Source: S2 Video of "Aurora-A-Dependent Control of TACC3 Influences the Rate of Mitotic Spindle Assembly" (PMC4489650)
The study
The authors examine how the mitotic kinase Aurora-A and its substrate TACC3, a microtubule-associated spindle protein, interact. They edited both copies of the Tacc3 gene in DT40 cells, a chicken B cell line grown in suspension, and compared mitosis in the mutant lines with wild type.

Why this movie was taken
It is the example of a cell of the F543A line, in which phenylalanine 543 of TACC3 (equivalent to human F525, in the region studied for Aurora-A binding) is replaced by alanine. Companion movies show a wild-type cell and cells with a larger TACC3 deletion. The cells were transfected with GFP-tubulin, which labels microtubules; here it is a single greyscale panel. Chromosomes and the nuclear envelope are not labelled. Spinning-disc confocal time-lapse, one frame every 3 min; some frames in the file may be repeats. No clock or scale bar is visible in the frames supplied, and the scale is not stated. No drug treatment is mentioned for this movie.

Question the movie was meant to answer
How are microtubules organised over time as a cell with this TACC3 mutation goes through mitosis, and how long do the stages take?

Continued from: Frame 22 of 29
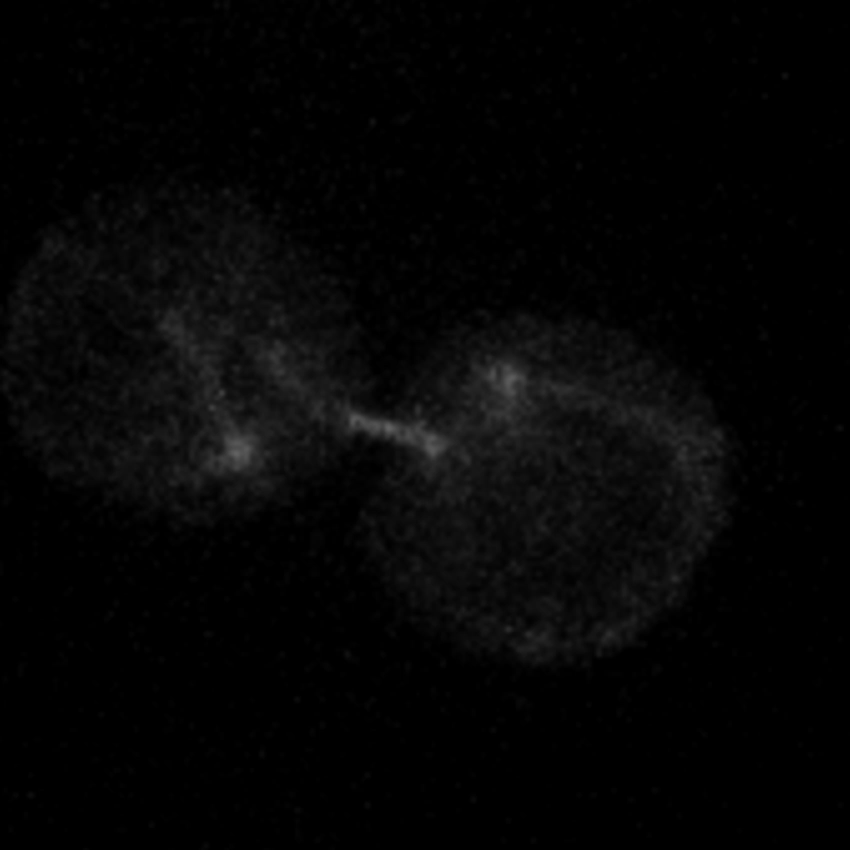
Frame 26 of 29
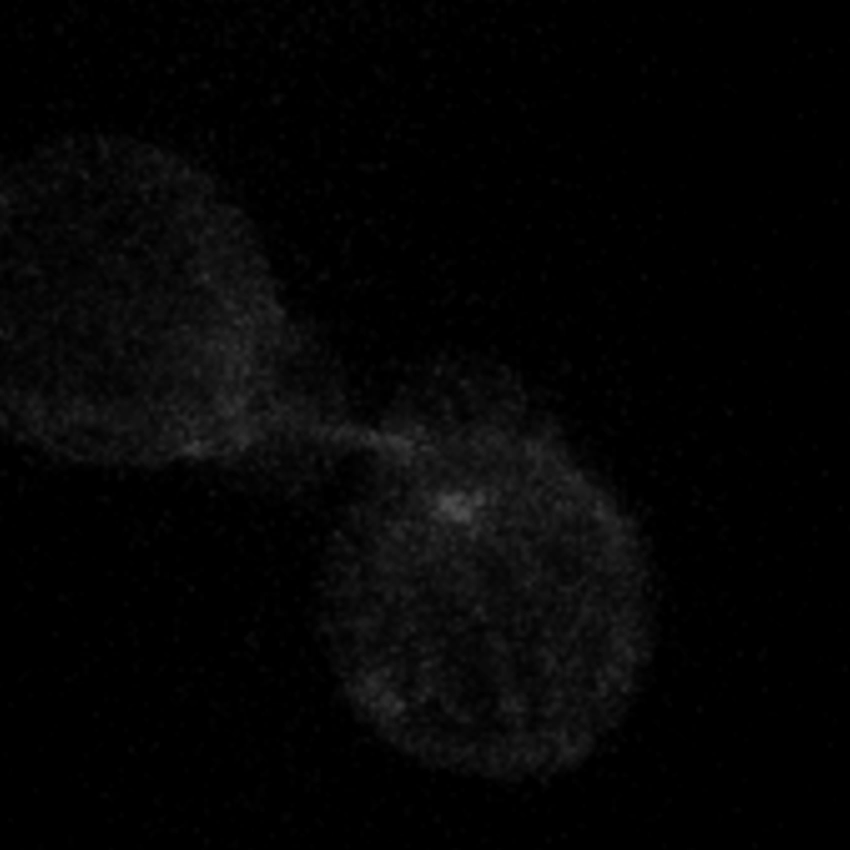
The daughters are pulling apart while a fainter microtubule bridge still links them; they may be nearing abscission but have not visibly completed it. Over about 6 min their bodies moved about 25% farther apart. Faint lobes of cytoplasm now flank the bridge, perhaps protrusions of cells regaining motility, which could help stretch it. The GFP-tubulin bundle did not keep shortening after the last note; instead it became thinner and dimmer. Its peak signal fell by roughly 40% while the cells as a whole lost only about 10%, so bleaching alone does not explain it. Microtubule loss before abscission would do this, but so could a bridge tilting out of the focal plane.

Both centrosomes first came closer to the bridge, one almost meeting its end, supporting the earlier idea of travel toward it. That centrosome then lay slightly deeper in its daughter, whereas the other lost its compact focus, leaving a broad haze facing the bridge and a small spot at the cortex. Cell rolling or focus could explain this loss, so it does not show a centrosome defect from F543A.

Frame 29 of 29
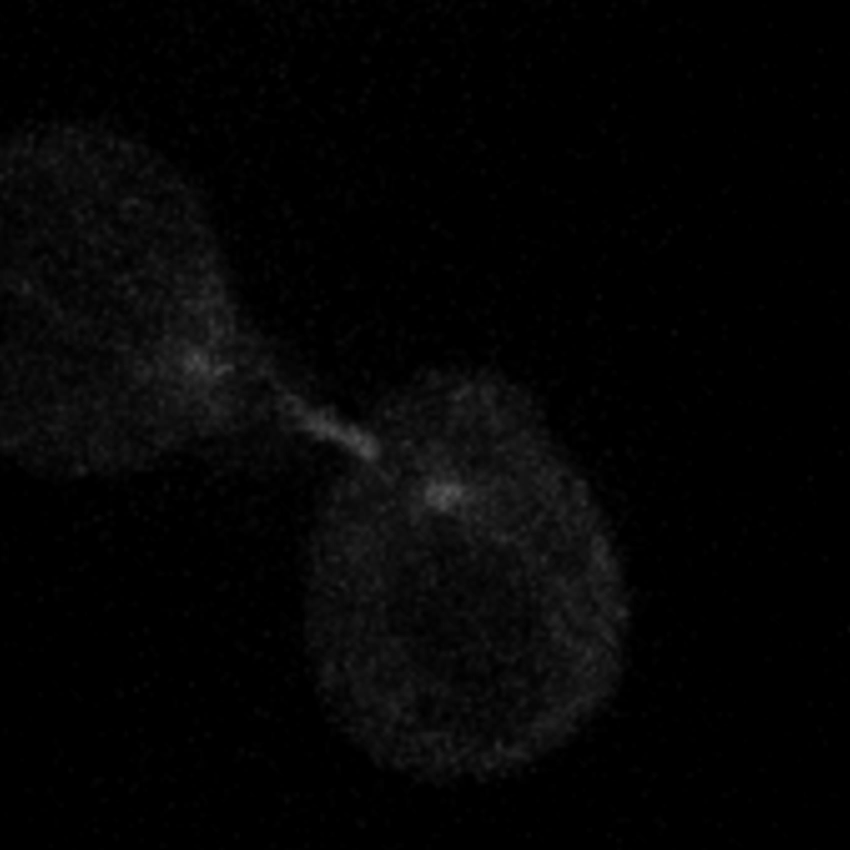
The daughters end the movie as two interphase-like cells still tethered by a midbody bridge, with no visible abscission about 30 min after anaphase was first seen. GFP-tubulin in the bridge has become a distinct rod again, so its earlier thinning and dimming were at least partly focus or tilt. The rod ends bluntly at one daughter, with only a faint trace beyond, and narrows to a thread toward the other. Uneven microtubule loss beside the midbody could produce this, but so could a bridge leaving the focal plane.

The centrosome that had blurred into haze is a compact focus again near its end of the bridge, so that loss was probably optical too. In the other daughter, the centrosome sits between the bridge and a large dim zone, probably the nucleus.

This F543A cell therefore completed bipolar assembly, anaphase and furrowing without an obvious delay. The lasting bridge is not evidence of one either: the wild-type companion still shows its bridge about 39 min after anaphase is first seen and lacks it in the next frame.

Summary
A dividing cell rebuilds one tubulin pool into successive machines: asters, spindle, central spindle, midbody and interphase arrays. This F543A cell began in probable late prophase, its two separated centrosomes flanking a dim nucleus. By about 9 min (frame 5), GFP-tubulin had abruptly filled the space between them, probably marking nuclear envelope breakdown and bipolar assembly. The spindle then turned or rolled with the cell, changed little in length, and showed pole focusing that varied from frame to frame. At about 24 min (frame 13) the poles had moved 40–50% farther apart and tubulin had shrunk to caps near the cortex, marking anaphase. A furrow had pinched the cell into a dumbbell by about 27 min, and a narrow bridge joined the daughters by about 33 min. Compact centrosomal foci and arrays around probable nuclei were evident by about 39 min, and the foci later lay near the bridge. At about 54 min the daughters remained tethered. Ten of the 29 frames are exact repeats, so times count only the 19 distinct frames, 3 min apart.

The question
Microtubules went from two asters (frame 1) to a bipolar spindle (frames 5–12), anaphase caps (frame 13), a midzone fan (frame 15) and a bridge beside interphase arrays (frames 18–29). Probable envelope breakdown to anaphase took about 15 min (12–18 min, given the sampling). Furrowing was well advanced 3 min later, and abscission was not seen in the following 27 min. In the wild-type companion the first stage took about 24 min, furrowing was equally quick, and its bridge was last seen about 39 min after anaphase was first seen. In the companion cell with a larger TACC3 deletion and a poorly organised spindle, the first stage took about an hour. So this F543A cell shows no delay or gross disorganisation, and passed from breakdown to anaphase faster than the wild-type example. That agrees in direction with a reported shortening of about 5 min in DT40 cells, whereas the same mutation slows HeLa cells by about 35 min (PMC5897774). Single cells cannot establish the size of the effect. Prophase length, chromosome alignment and kinetochore fibres cannot be judged here.

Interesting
1. Anaphase came early rather than late, although this mutation reduces TACC3 on spindles (PMC5897774). DT40 kinetochore fibres have only about four microtubules, so they may depend less on TACC3 than human ones (PMC5897774); why the stage would shorten is not shown. My confidence that this cell was quick is high, but low that F543A caused it. Timing many cells with chromosome and checkpoint markers would test it.

2. The metaphase poles alternated between blunt and tapered, and the more focused pole swapped ends (frames 7–10). Unstable focusing is possible, but wild-type poles also look blunt and uneven, so tilt is the simpler explanation. Full z-stacks with a centrosome marker in both genotypes would separate the two.

3. Each daughter's centrosome appeared to move from the far side toward the bridge, ending close to it (frames 18–29), and tubulin also gathers beside the bridge in wild type. Centrioles in mammalian lines often travel along the nuclear envelope but reach the bridge only occasionally (PMC2893098). I am moderately sure of the position, less sure of active travel, because the daughters may roll. Three-dimensional tracking with centrin and nuclear markers would test it.

